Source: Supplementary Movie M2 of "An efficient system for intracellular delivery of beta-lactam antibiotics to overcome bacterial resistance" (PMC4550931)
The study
The authors couple penicillin G to short natural terpenes (geranyl or farnesyl), with or without an environmentally sensitive bond, form nanoparticles from the products, and test their toxicity, their interaction with mouse macrophages and their activity against Staphylococcus aureus.

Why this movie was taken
It belongs to the cell-uptake tests. Living RAW 264.7 mouse macrophages were given FaPenG nanoparticles (farnesyl joined to penicillin G by a simple ester, no sensitive bond); no infection is described for these tests. Green is BODIPY FL C12 cholesteryl ester, a dye mixed into the particles at 0.5%, so it reports the dye and not the drug itself. The grey image shows the cells. Single panel, time-lapse confocal, 63x objective, cells kept at 37 °C. A title card reads "after 2h"; frame interval and total duration are not given. Scale bar 20 µm.

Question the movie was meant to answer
At about 2 h of incubation, where is the green signal relative to the cells, and what form does it take?

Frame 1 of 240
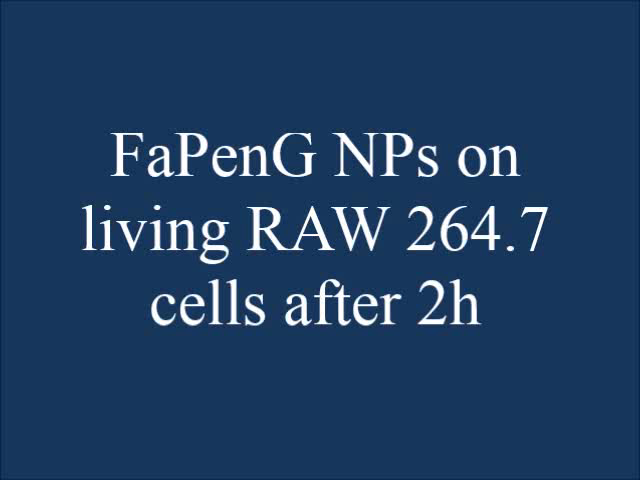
RAW 264.7 macrophages are professional engulfing cells: they constantly sample their surroundings by membrane ruffling, pinocytosis and phagocytosis, and pass what they take in through early and late endosomes to acidic lysosomes rich in esterases and lipases. Here they have been given FaPenG nanoparticles, in which penicillin G is joined to the lipid-like farnesyl chain by a simple ester. Free penicillin enters mammalian cells poorly, so particles carried in by endocytosis could bring the drug closer to bacteria sheltering inside macrophages, provided the ester is eventually cut.

The BODIPY cholesteryl ester mixed into the particles is the tracer. If the particles are endocytosed, the dye should lie in discrete spots within the cytoplasm, probably vesicles; particles merely stuck to the surface should outline the cell edge. Dye that leaves the particles could instead spread through membranes or collect in lipid droplets, which can also look like spots, so spots alone would not prove intact particles or delivered drug.

This opening frame is only a title card, stating that living cells are filmed after 2 h with the particles. It shows no cell or dye, so any early binding and entry precede the recording, and uptake cannot yet be judged.

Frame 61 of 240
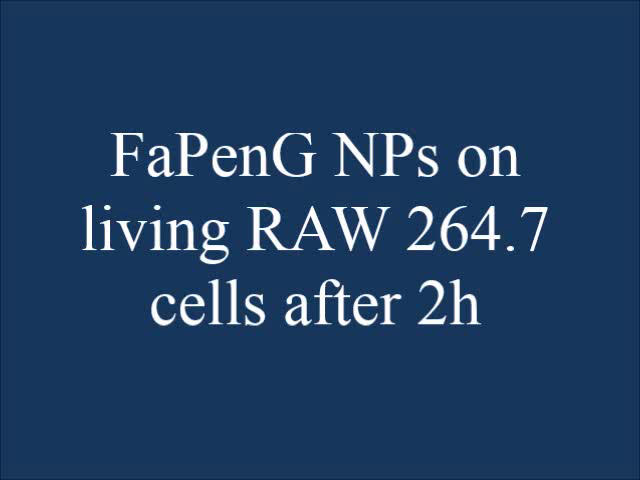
The macrophages are still out of view: the title card simply stays up through this interval, so neither the cells nor the BODIPY cholesteryl ester can be followed yet. That tells us nothing about uptake, and no biological time can be assigned to these frames, because a held title is not a recording of the culture. The location and form of the dye at about 2 h remain open until the first cell image appears.

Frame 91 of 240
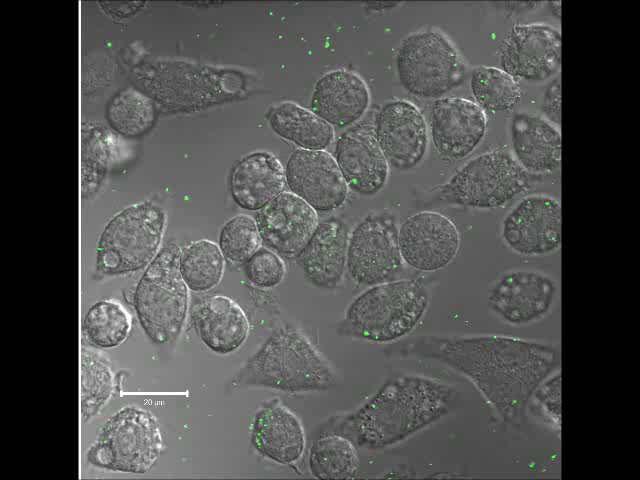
At about 2 h the macrophages are meeting the particles at their surface and probably taking some in: the BODIPY cholesteryl ester forms separate small spots, some along cell margins and others within cell outlines, with many still free between cells. No continuous rim or diffuse glow is visible, so the dye has not broadly filled membranes or cytoplasm at detectable levels. Spots over the cell body fit endocytic vesicles, most of all in the central vacuolated cell, where they gather around its large vacuole, and in the cell beside it, which is dotted across much of its area. One image still cannot exclude particles lying on the membrane or dye in lipid droplets.

Loading differs between neighbours: one cell carries a dense cluster along one side, while several rounded cells show almost none, perhaps reflecting unequal uptake or the chosen focal plane. Some cells are well spread and several contain large clear vacuoles, probably macropinosomes or swollen endosomes, which are mostly free of dye inside. The brighter spots, including those outside cells, are probably particle clusters rather than single nanoparticles.

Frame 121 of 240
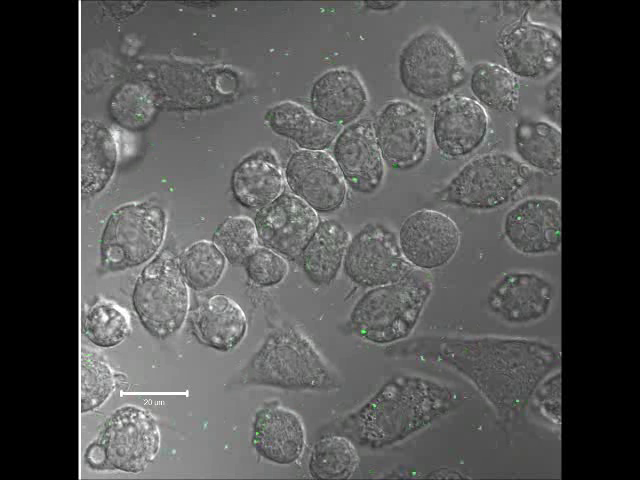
The macrophages hold on to some particles while the rest keep drifting in the medium. Spots between cells take new positions from image to image, as expected for Brownian motion or flow. By contrast, several stay with their cells: the bright spot at the lower edge of one vacuolated cell, another bright spot at the end of a cell in the chain above the central group, the side cluster, the spots beside a large vacuole and the dots within the central vacuolated cell and its neighbour. This weakens chance overlap as an explanation and supports binding or enclosure in vesicles, though it does not separate the two.

Cell-associated dye does not build up: several spots dim or vanish, including in the side cluster. Focus shift, bleaching or particle loss could explain this, and no diffuse glow replaces them.

The cells stay active. One in the central group pushes out a bulge and withdraws it, another shifts against its neighbour, and the vacuoles persist, still mostly dye-free inside. Such movements probably reflect actin-driven remodelling, but no spot is clearly seen being engulfed.

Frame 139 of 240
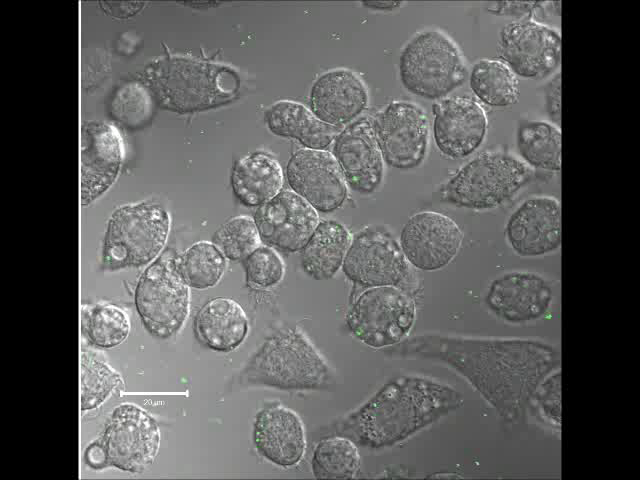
The macrophages keep reshaping while a few particle-derived spots travel with them. The clearest case is the vacuolated cell below the central group: it draws in its upper flank and changes from elongated to nearly round, leaving a faint, fibrous fringe, probably retraction fibres left as actomyosin contracts and adhesions let go. Its BODIPY spot stays at the same lower edge throughout, which argues for firm binding or a vesicle just under the membrane, but still does not choose between them. Such rounding is common in motile macrophages, and one cell is no evidence of toxicity.

The spread cell at the upper left shows fine spikes, probably filopodia or retraction fibres, with no particle visibly caught on them. The side cluster and the bright spot in the chain cell persist; those beside the large vacuole vanish and one reappears. The dotted cell of the central group dims, then shows spots again along its upper side. Because it was dotted from the first image, this is more likely a change of focal level than a burst of uptake. Dye remains punctate, with fewer coloured particles visible between cells than at the start.

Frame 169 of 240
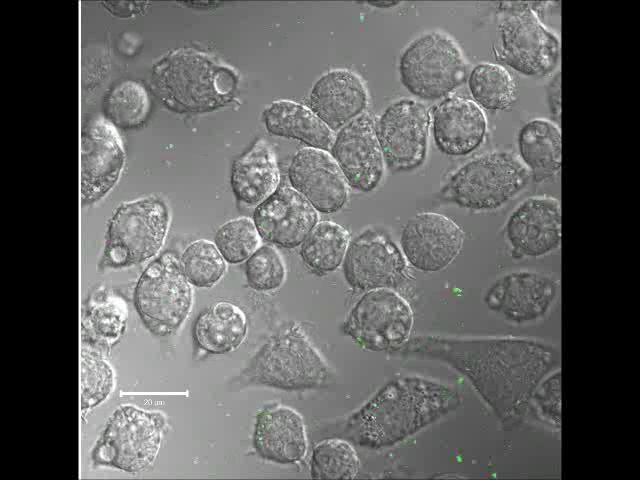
The macrophages keep remodelling their surface. One vacuolated cell at the left of the central group, round at first, pushes out a lobe on its free side and stretches into a pointed shape, its vacuoles shifting with it; a cell at the left edge raises ruffle-like folds. This is probably actin-driven protrusion, which in macrophages can also feed macropinocytosis, yet no particle is clearly caught in these folds. The spread cell at the upper left loses its longest spikes, so shape change runs both ways. Inside the rounded cell below the central group, two neighbouring clear vacuoles move together until their outlines overlap, either starting to fuse or sliding over each other in depth; neither fills with dye.

An association with a cell can fade or return. The dotted cell of the central group loses most of its spots, through a focus change, bleaching or real loss. A clump beside a cell at the right leaves. The spot at the rounded cell's lower edge, the chain-cell spot and the side cluster persist, while those beside the large vacuole fade. The dots beside the vacuoles of the central vacuolated cell, present since the first cell image, brighten again after dimming, so they are better read as retained dye than as new arrivals. The dye remains punctate.

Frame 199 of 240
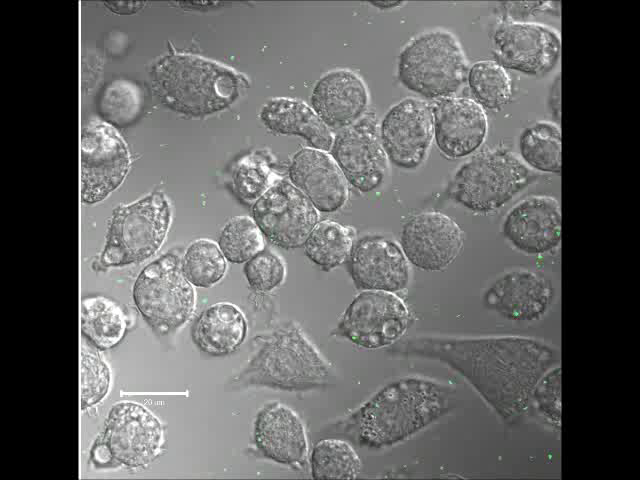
The macrophages keep reversing their shape changes, extending and pulling back as actomyosin probably alternates with actin-driven protrusion. The cell at the left of the central group withdraws the pointed lobe it had just made, rounds up, then raises a ragged, ruffled edge on its free side. A dye spot appears at this edge late on but is gone by the current frame, so contact with an active surface did not lead to visible capture. The spread cell at the upper left regrows spikes, and the vacuolated cell below the central group broadens and draws out a point. Where that cell had two overlapping vacuoles there is now one larger clear outline, about 6 µm across, which suggests fusion, although one vacuole lying over the other is not excluded.

That cell keeps its BODIPY spot at the lower edge through this second shape change, which strengthens the case for firm attachment or a submembrane vesicle. The dots in the central vacuolated cell also remain, and the chain-cell spot dims. The side cluster is sparser but still present, whereas the spots beside the large vacuole are no longer evident. A bright spot now overlies a cell at the right, too recently to call uptake. Overall, cell-associated dye remains sparse and punctate, without clear accumulation.

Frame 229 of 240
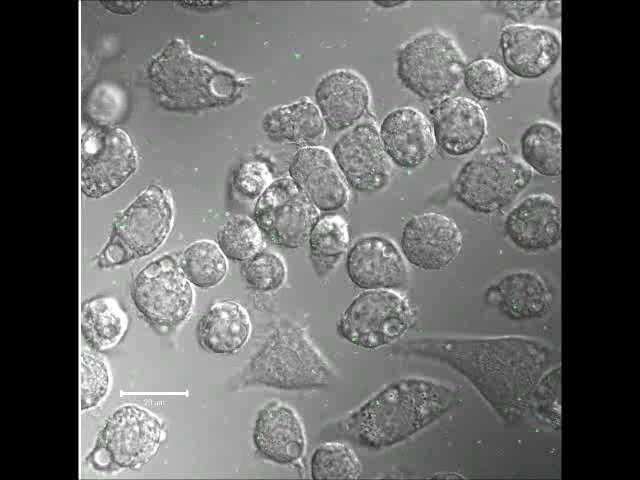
The macrophages go on remodelling one by one. A small vacuolated cell on the lower side of the central group draws out a thin tapered lobe, probably by actin-driven protrusion or while pulling off its neighbour. The elongated cell above the group shortens, and the spread cell at the upper left extends a broad projection where it had only a thin spike. A large clear vacuole in the side-cluster cell becomes sharper. A fainter ring had been visible there before, so it has more likely moved into focus than newly formed, and it holds no obvious dye.

The BODIPY spot at the lower edge of the vacuolated cell still stays put. Dye over the cell at the right persists through the interval but becomes smaller and dimmer, so it was more than a passing contact. Spots along the lower edge of the large central vacuolated cell brighten midway and then fade, consistent with motion through the focal plane as much as with uptake. The side cluster is now very faint. Retention is therefore selective and sparse, without clear accumulation, and surface and vesicle remain unresolved.

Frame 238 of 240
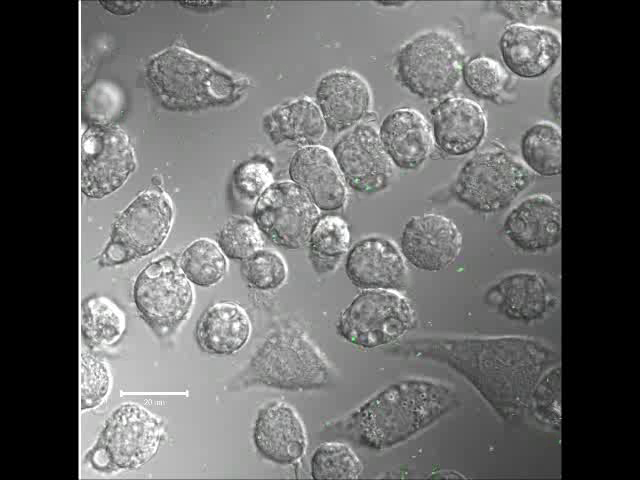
The macrophages end the recording still remodelling, with only a little particle-derived dye held on or in them. The elongated cell at the left, with a vacuole at its tail, pushes out a small round knob that comes to sit on a thin stalk. This could be a bleb, where pressure lifts membrane off the cortex, or a narrow actin-based protrusion; it carries no visible dye. The spread cell at the upper left pulls in its broad projection.

The BODIPY spot over the cell at the right disappears, so that association, though it outlasted several images, ended or left the focal plane. The faint remainder of the side cluster is also lost from view. The spot at the vacuolated cell's lower edge remains, as do spots low in the large central vacuolated cell and a faint one in the spread, granular cell at the bottom. Spots appear beside the large rounded cell at the upper right, where it meets its small neighbour. At about 2 h, then, dye is punctate, partly cell-associated and partly free; internalisation is plausible, but drug release is not tested here.

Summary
RAW 264.7 macrophages sample their surroundings by ruffling and endocytosis, a plausible entry route for FaPenG particles, whose ester would then have to be cut to free penicillin. Frames 1–90 are a title card. From frame 91, nominally about 2 h, the BODIPY cholesteryl ester marks separate spots between cells, at their margins and over their bodies. The frame interval is unknown, so later changes cannot be given in minutes.

From 91 to 238 many cells rounded, extended or withdrew lobes and spikes, probably through actin and myosin. Clear vacuoles persisted, and two in one cell came together and gave way to a single larger outline between 139 and 199. Spots in the medium changed place from image to image, but several spots stayed with cells. One kept to the lower edge of a vacuolated cell as it rounded by 139 and broadened by 199, and was still there at 238. A spot in the granular spread cell at the bottom and dots beside the vacuoles of the central cell also lasted, though dimmer. The dense side cluster in another cell thinned by 199 and was lost from view by 238. Visible dye signal fell by about three quarters, both on cells and between them. Bleaching, focus, particle loss and the coarse colour of the file could all contribute, so the fall does not show that cells cleared the dye.

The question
At about 2 h the dye is punctate: some spots lie between cells, some at cell edges and some over cell bodies, with no obvious continuous membrane outline or diffuse cytoplasmic glow. Frame 91 shows this best. Frames 139, 199 and 238 show that a few spots stay with moving cells, supporting attachment or vesicular uptake.

The movie answers the question partly. It shows the form of the signal and its cell association clearly, but not whether most associated spots are inside. No engulfment was clearly seen, and one focal plane without a membrane or endosome marker cannot separate surface from interior. The companion recording of the same particles at 5 h shows many more spots over the cells, which fits growing association, but its cells and imaging settings may differ. Intact particles and penicillin release are not tested.

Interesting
1. Large vacuoles stayed mostly dye-free, notably in the spread upper-left cell (91–238), and two in the cell below the central group probably fused or overlapped (139–199). They may be macropinosomes or swollen endosomes that do not receive much particle dye. The lack of visible dye is fairly certain; fusion, vacuole identity and any link to treatment are not. Test with fluid-phase dextran, LAMP1 staining, z-stacks and untreated cells.

2. The side cluster was lost from view while one edge spot persisted at reduced brightness. Dye may have detached, been processed or bleached in one cell, but been firmly held in the other; part of the difference may simply be that small, dim spots drop below detection first. The difference is visible; the cause is uncertain. Test with z-stacks, an extracellular quencher, bleaching controls and a second particle label.

3. The triangular cell and large spread cell barely changed shape and carried little dye, whereas several smaller vacuolated cells remodelled repeatedly. Activation state or adhesion might govern motility and particle capture, although the granular spread cell at the bottom also kept its shape and held one spot throughout. Confidence is low with so few cells. Test by scoring shape, activation markers and internal dye in many cells, with and without particles.

